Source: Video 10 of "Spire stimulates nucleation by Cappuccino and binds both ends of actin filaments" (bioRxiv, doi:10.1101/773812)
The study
The authors use purified proteins, bead assays and fly genetics to ask how two actin-assembly proteins needed in oocytes, Spire (Spir) and the formin Cappuccino, work on actin filaments. Spir has four actin-binding WH2 domains, named A to D.

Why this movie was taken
It compares beads carrying the N-terminal half of Drosophila Spir (SpirNT), wild type in the left panel and the A* mutant in the right panel. In A*, three conserved hydrophobic residues of the first WH2 domain are changed to remove its actin monomer binding. No cells and no Cappuccino are present. Beads are 1 µm Flash Red streptavidin beads (green channel; bright, whitish spot in each panel). Actin is 1 µM, 20% Oregon Green labelled (magenta), with 1 µM S. pombe profilin. Imaging is TIRF microscopy on a coverslip. The movie opens with a title card; a printed clock, apparently min:s, reads 04:40 in the last frame. Time zero is when the actin mix was fully added; imaging typically began about 30 s later. Scale bar 5 µm.

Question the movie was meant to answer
How does actin around the beads change over time, and does it differ between the two panels?

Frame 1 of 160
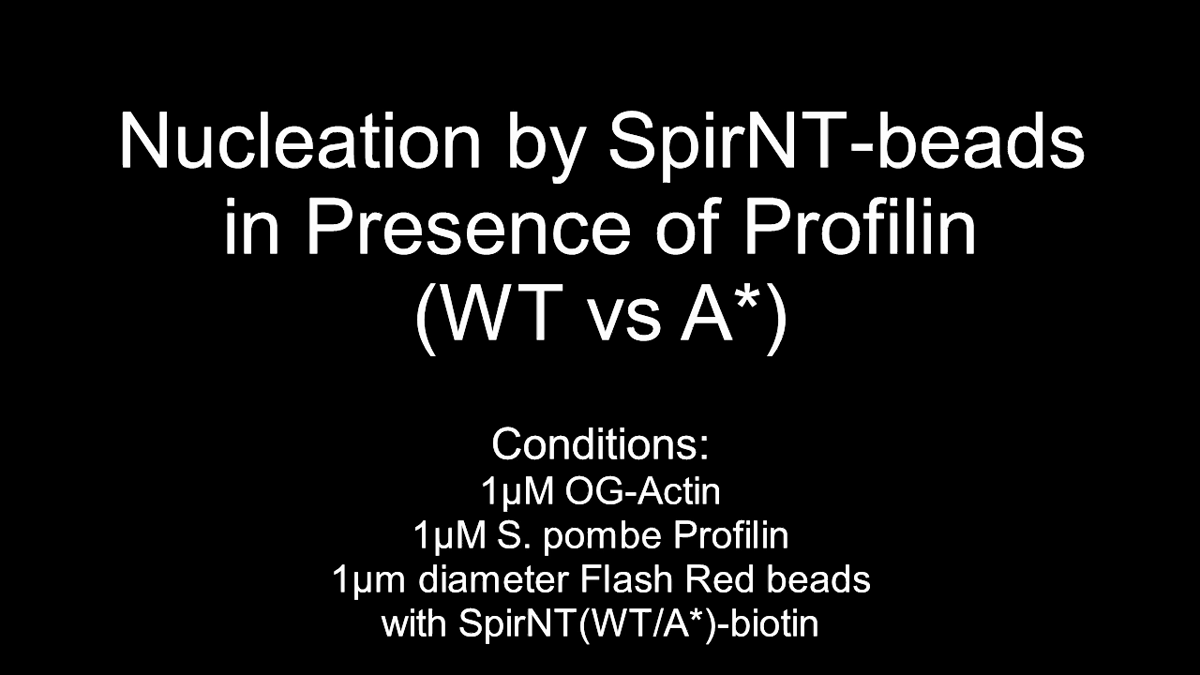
This is a purified actin-assembly system in which only Spir, held on a bead, is there to start filaments. SpirNT carries four WH2 domains, A to D, each of which can hold an actin monomer. Earlier work suggests that the domains and the linkers between them gather monomers into a small seed, getting past the slow step of nucleation. Free monomers then add to the seed, mainly at its fast-growing barbed end. Profilin, equimolar with actin here, binds monomers on their barbed face. It suppresses spontaneous nucleation and pointed-end addition but still lets monomers join barbed ends, so any filaments formed should depend more on Spir. WH2 domains bind an overlapping face, so Spir probably has to compete with profilin for monomers.

The biotin tag fixes SpirNT to the streptavidin bead, so the movie can show whether filaments form at the bead, stay attached or leave. The A* mutant asks whether monomer binding by the first WH2 domain is needed for nucleation or for what happens to filaments at the bead. With Cappuccino absent, the formin cannot contribute.

This frame is only the title card, which names the reaction "nucleation". No bead or actin is visible yet, so the state of the reaction and any wild-type versus A* difference remain unknown.

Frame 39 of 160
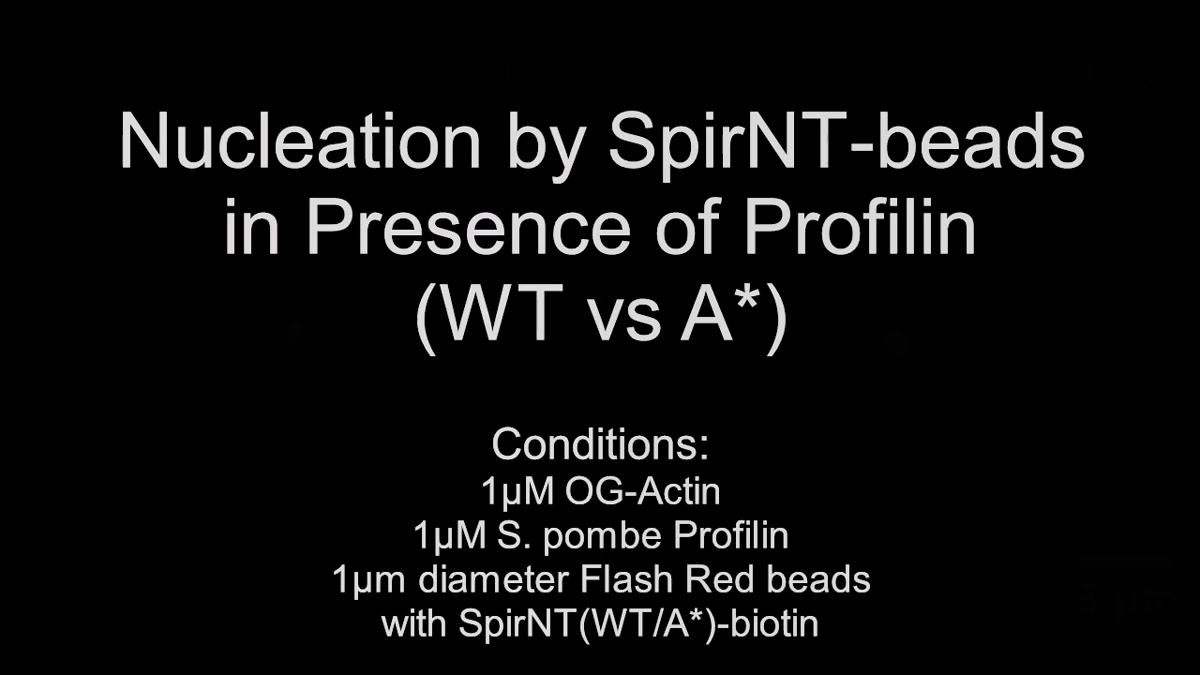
The actin reaction still cannot be read: the title card is only beginning to fade into the recording, with a barely visible trace of a bead in each panel and of the scale bar. No actin filament can be made out at either bead, but at this stage of the fade that is not evidence that none exist, and the wild type and A* beads cannot yet be compared.

The system probably will not be at its true start when it appears. Imaging typically began about 30 s after the actin mix was added, so Spir on the beads could already have gathered monomers into seeds and begun filaments by then. Any actin present in the first clear frame should therefore be read as the product of that unseen period, and not as a time-zero baseline.

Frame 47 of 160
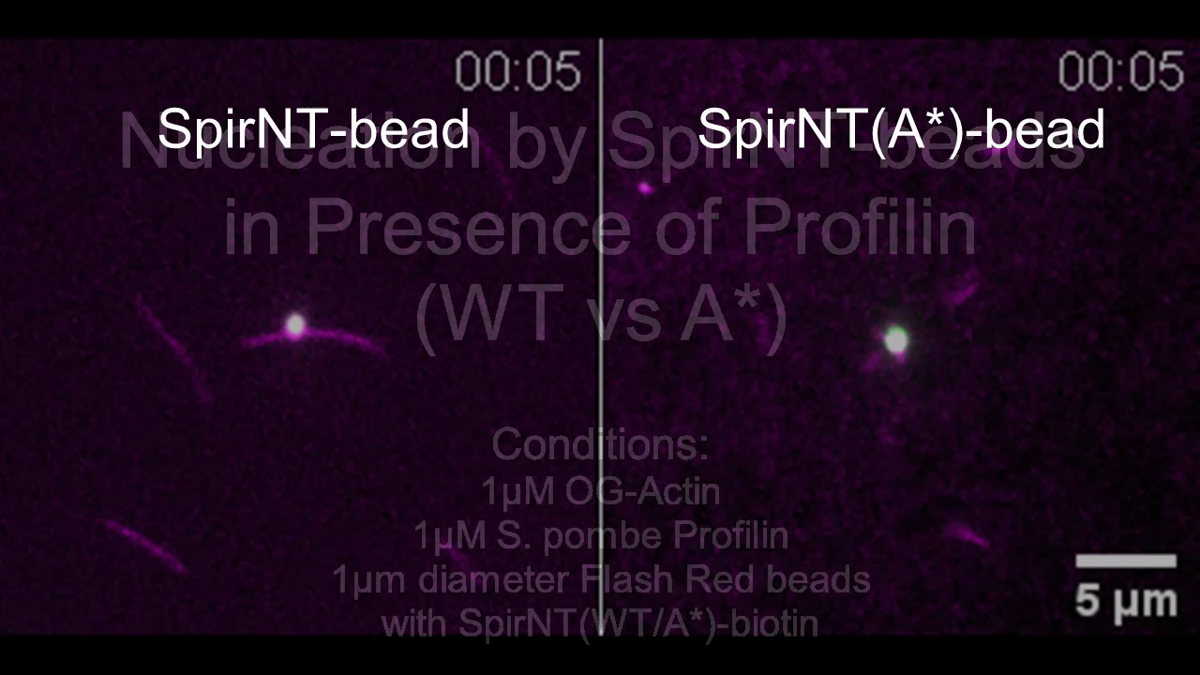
Actin has already polymerised in both reactions by the first readable moment, so the filaments seen were started earlier. In the wild-type reaction, a filament about 7 µm long passes just beside the bead at 00:00 and touches it along its side at 00:05, with an arm on either side. It changes its curve in those 5 s without clearly lengthening, so this is bending or drifting by a loosely held filament. SpirNT may be holding its side, but chance contact, or two filaments leaving the bead, is still possible.

At 1 µM actin, barbed ends typically add about 0.03 µm/s, so 30 s gives only about 1 µm. The clock therefore probably does not count from mixing, or filaments have joined end to end.

The A* bead has only a short, faint tuft, and its neighbours are shorter too. Both reactions contain filaments away from the beads, so spontaneous nucleation or release from other beads is possible. One early view cannot establish a nucleation defect.

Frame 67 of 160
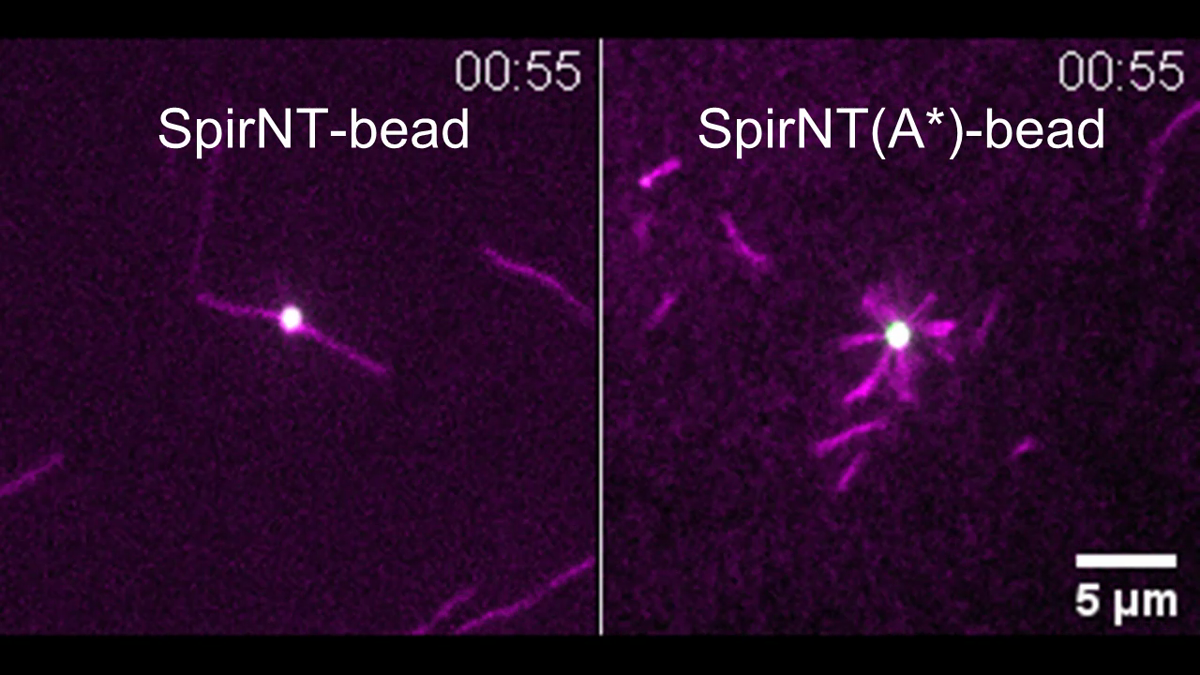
The A* bead is producing filaments from many sites, so monomer binding by the first WH2 domain is not needed to start them; the remaining three domains are probably enough. Its faint tuft becomes separate stubs by 00:30 and a crowded star of short filaments by 00:55, most reaching 2-3.5 µm. That is roughly 0.05 µm/s, somewhat faster than the 0.03 µm/s expected for 1 µM actin but close to the rate elsewhere in this movie, as for free barbed ends using profilin-actin. The barbed ends are therefore probably pointing outward, with pointed ends held at the bead, although polarity is not marked. Unattached filaments lie nearby, but release and drifting in cannot be told apart.

The wild-type bead stays on the same filament as it bends, making chance contact less likely. That filament lengthens from about 7 to 10 µm, about 0.06 µm/s, much as an unattached neighbour does, so its growing end is probably free. Hardly any others join it. One possible reason is that wild-type domain A binds barbed ends, blocking growth of new seeds, and A* relieves this; the matching region of human Spire does cap barbed ends (PMC3934834). With one bead each, unequal Spir loading could also explain the difference.

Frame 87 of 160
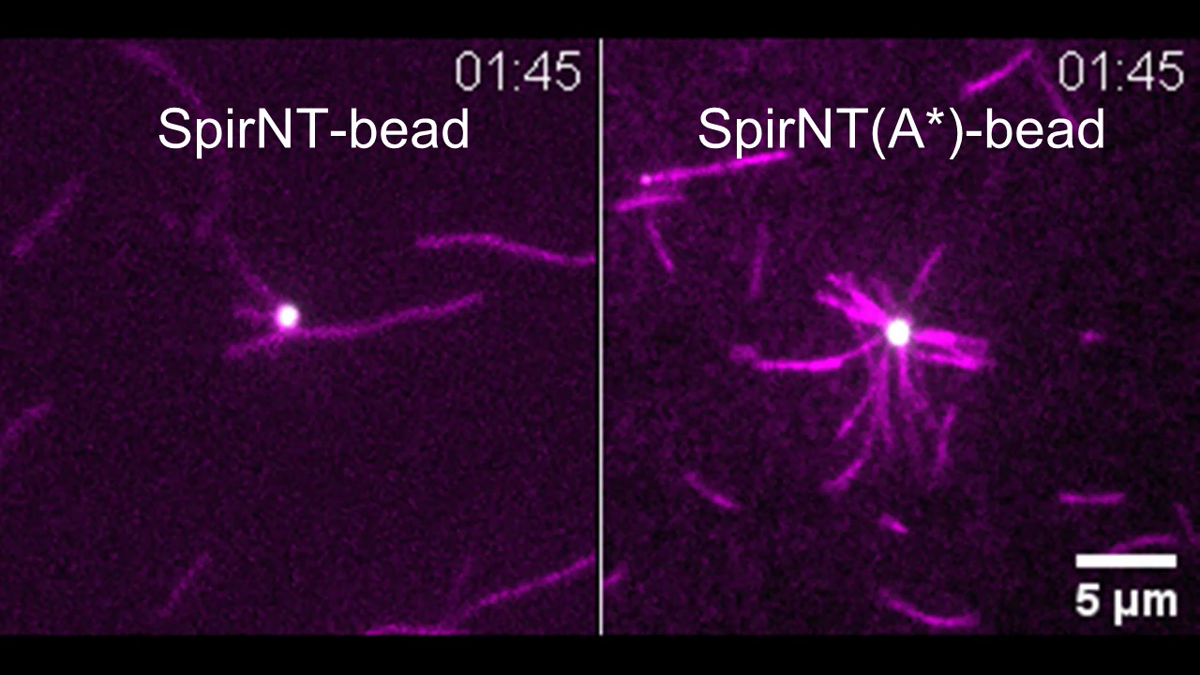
The A* bead is mainly elongating filaments it already started, and it still holds them at one end. Its arms splay and reorient but keep converging on the bead, and most lengthen from 2-3.5 µm to about 4-5.5 µm, a few further. About ten arms already cross 3 µm from the bead by 01:10 and no more do so by 01:45, so most seeding was probably early. This supports free, probably barbed ends pointing outward and pointed-end anchoring without domain A. Away from the bead, a short filament held at a surface spot is joined by a passing one at about 01:05, and the two then swing as one filament of 6-7 µm until 01:45, so end-to-end annealing probably occurs here.

The wild-type bead keeps its long filament, which now runs past its edge. One arm grows from about 5.5 to 10 µm while the other shortens from nearly 5 to 3.5 µm. A single side-held filament growing at one end and slipping along the bead would explain this better than two equivalent filaments growing outward. The net gain of about 3 µm fits one end growing at 0.06 µm/s, without annealing. From 01:15 a short extra arm is also seen, so a few other filaments may be nucleated or captured there. Unequal Spir loading remains possible.

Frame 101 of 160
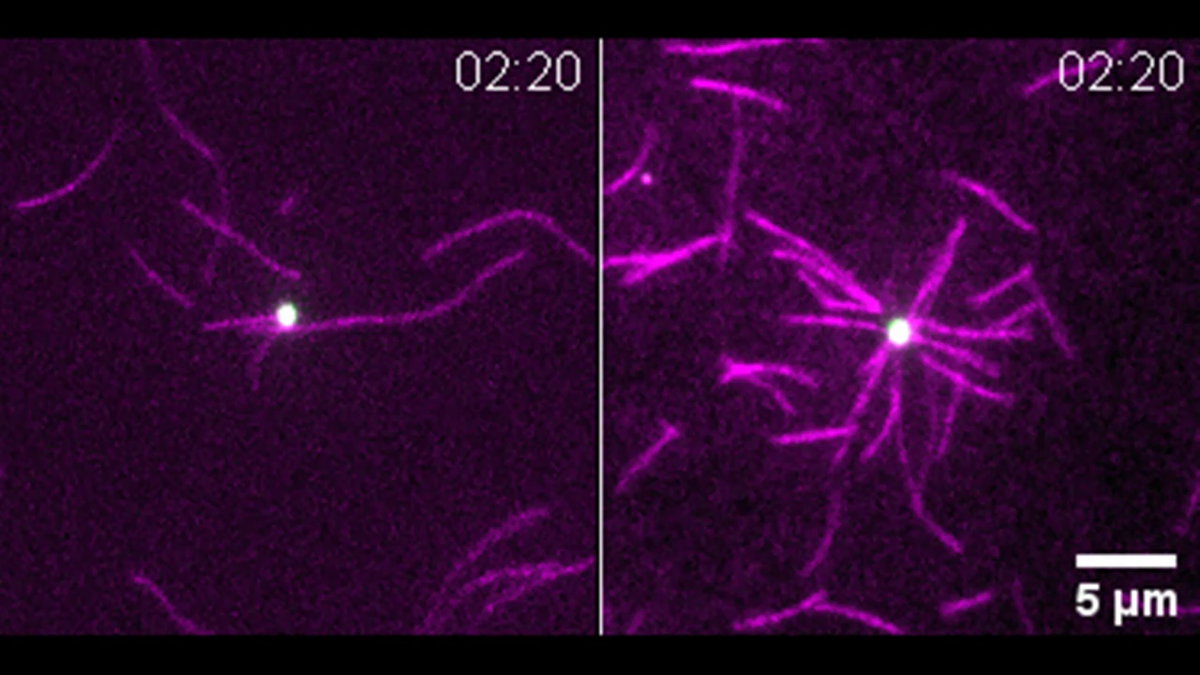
The A* bead remains a stable hub for growing filaments. Its arms sweep and fan apart between time points yet keep meeting at the bead, and many now reach about 6-7 µm. That modest gain fits continued addition at free ends and anchoring without domain A. Longer, kinked arms may be overlapping filaments. Several unattached filaments now lie close to the bead, some within a few micrometres. They could have been released, but 5 s gaps do not exclude landing from solution.

The wild-type bead still has few filaments, but it gains one: from 01:50 a faint short filament points away from the bead on a bare side, and it lengthens from about 2.5 to 4 µm by 02:20 with its inner end at the bead. That is what nucleation followed by retention should look like, so wild-type SpirNT probably still starts filaments, only rarely. The long arm grows from about 10 to 12.5 µm, as fast as a free end here, while the opposite side no longer shortens and shows arms of about 4 µm. This weakens my earlier slipping explanation in favour of separate filaments meeting at the bead. Another filament reaches the bead from about 01:55 to 02:15, but its end lies roughly 2 µm away by 02:20, so wild-type contacts can be short-lived, although whether Spir ever bound it is unknown.

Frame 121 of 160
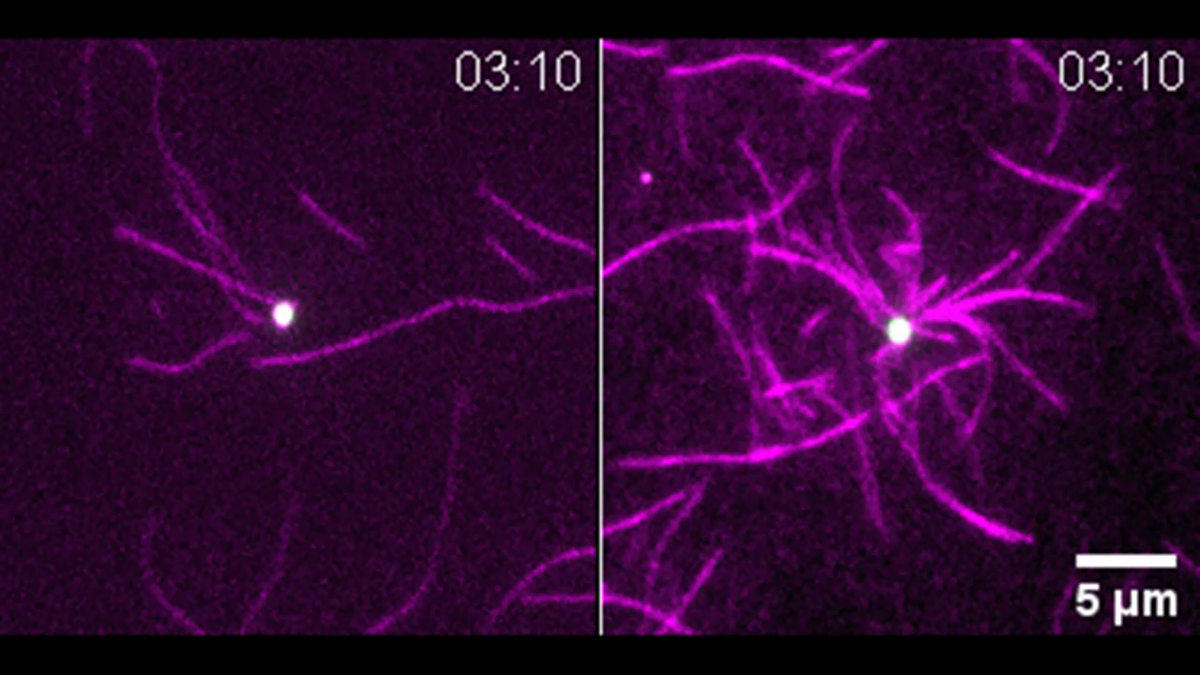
The wild-type bead repeatedly lets go of filaments and regains them. Its new short filament keeps growing to about 5 µm by 02:35, held at the inner end, then is no longer seen there at 02:40. In that same view the long filament, now about 17 µm, lifts off the bead and shows its own near end just beyond it, so the arm on the other side is a separate filament. The long filament is back at the bead by 02:45, and at 03:00 its near end sits on the bead, but by 03:10 that end lies about 3 µm away. The opposite filament, 6-7 µm long, also comes off by nearly 4 µm at 03:00, touches at 03:05 and ends about 2 µm away at 03:10. Contact near filament ends is therefore lasting but reversible. Two or three others now converge on the bead after approaching from nearby, so wild-type SpirNT is probably capturing filaments as well as nucleating them.

The A* bead still holds many arms, several now about 9-10 µm, as steady growth at about 0.06 µm/s would give. Its star is less orderly: the side facing the wild-type panel has lost clear radial arms, and long filaments cross nearby. Some arms have probably detached or bent away, but no release can be followed. A* anchoring may therefore be less durable than I suggested.

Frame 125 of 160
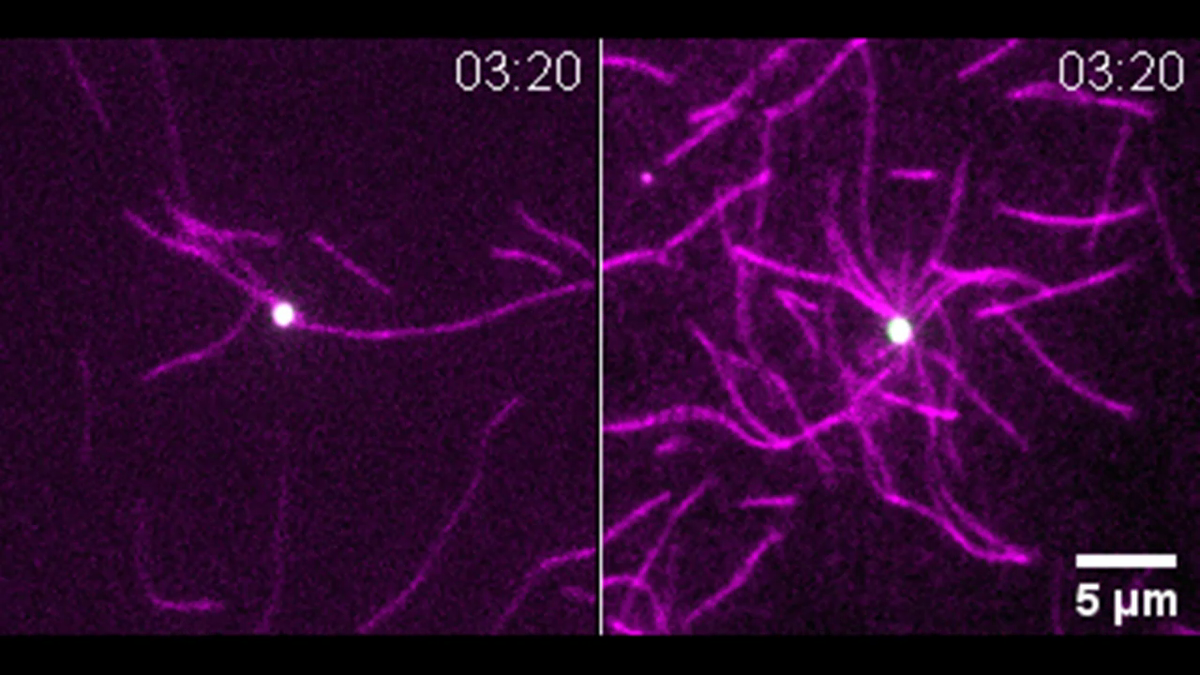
The wild-type bead regains the long filament once more: by 03:15 the filament meets the bead again, and at 03:20 it still runs from the bead out of view. SpirNT is probably recapturing it, and the filament's slow diffusion near the surface keeps it within reach. With no free monomer seed needed, this looks more like filament binding than nucleation, although whether Spir grips its end or its side is unclear. The filaments on the opposite side bunch tightly by 03:15 and splay again by 03:20, while one that had reached the bead now ends several micrometres away.

The A* bead keeps a clear fan of arms. One unattached filament ending about 5 µm from the bead at 03:15 appears to reach it at 03:20, through capture or, as likely, simple crossing of another arm. On the far side, a filament's near end seems to shift from about 2.5 to 5 µm from the bead, suggesting release if it is the same filament. Exchange at the bead is therefore possibly not unique to wild type. Elongation over 10 s is too small to judge.

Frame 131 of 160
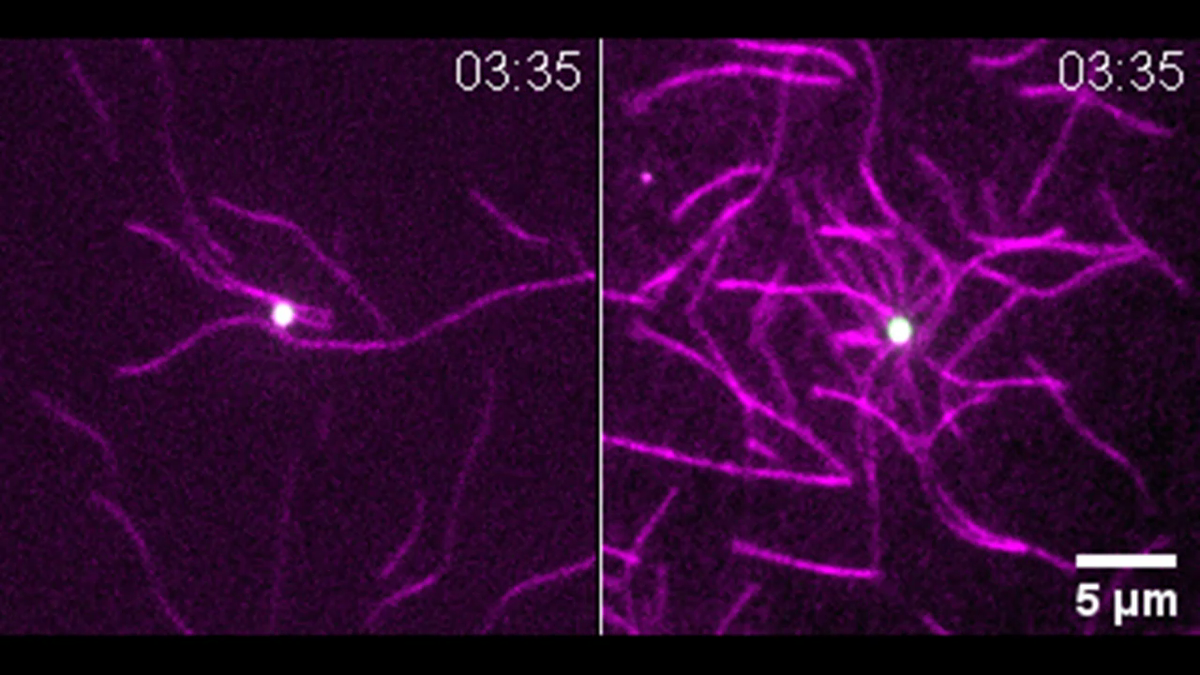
Filaments at the wild-type bead are being held loosely enough to slide and swap, which fits weak side-binding by SpirNT, although simple crowding near the surface could do the same. Filaments that ended at the bead at 03:20 run alongside and just past it from 03:25, and by 03:35 some reach about 2 µm beyond. The recaptured long filament still passes the bead's edge. Above the bead, two pieces of about 5 and 4.5 µm are followed at 03:35 by one continuous filament of roughly 10-11 µm. End-to-end annealing would explain that far better than growth, since 15 s should add only about 1 µm, but overlap is possible.

The A* bead keeps its hub: its arms bow together at 03:30 and fan out again at 03:35 without losing their common origin, so many tethers remain firm yet flexible. One long filament that seemed to reach it at 03:20 probably ends 4-5 µm away by 03:25, so that contact was brief binding or mere crossing. No new burst of nucleation is evident at either bead.

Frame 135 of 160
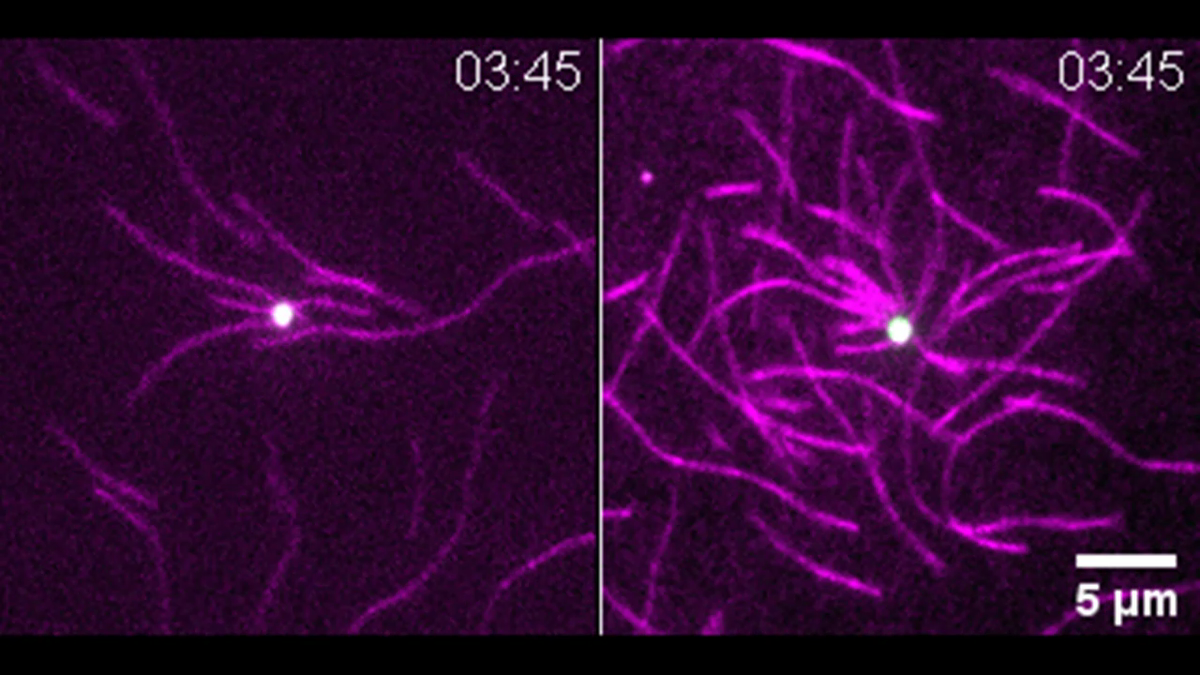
Filaments at the wild-type bead are sliding past one another while SpirNT holds them loosely. The recaptured long filament shifts along the bead: its near end, beside the bead at 03:35, lies about 1.5 µm past it by 03:45, with a small gap between filament and bead. Another filament extends from about 2 to 4.5 µm beyond the bead, too fast for growth (about 0.6 µm in 10 s), so it probably slid or straightened. The piece I called annealed is less convincing, because it now has a doubled stretch that suggests overlap.

The A* bead keeps its anchored arms, which sweep from a broad fan into a dense tuft on the side facing wild type. Its bright 2-3 µm stubs are too long to have grown in 10 s, so they are probably older arms swinging into the TIRF layer, not new nucleation. Long unattached filaments drift across below the bead without clear capture.

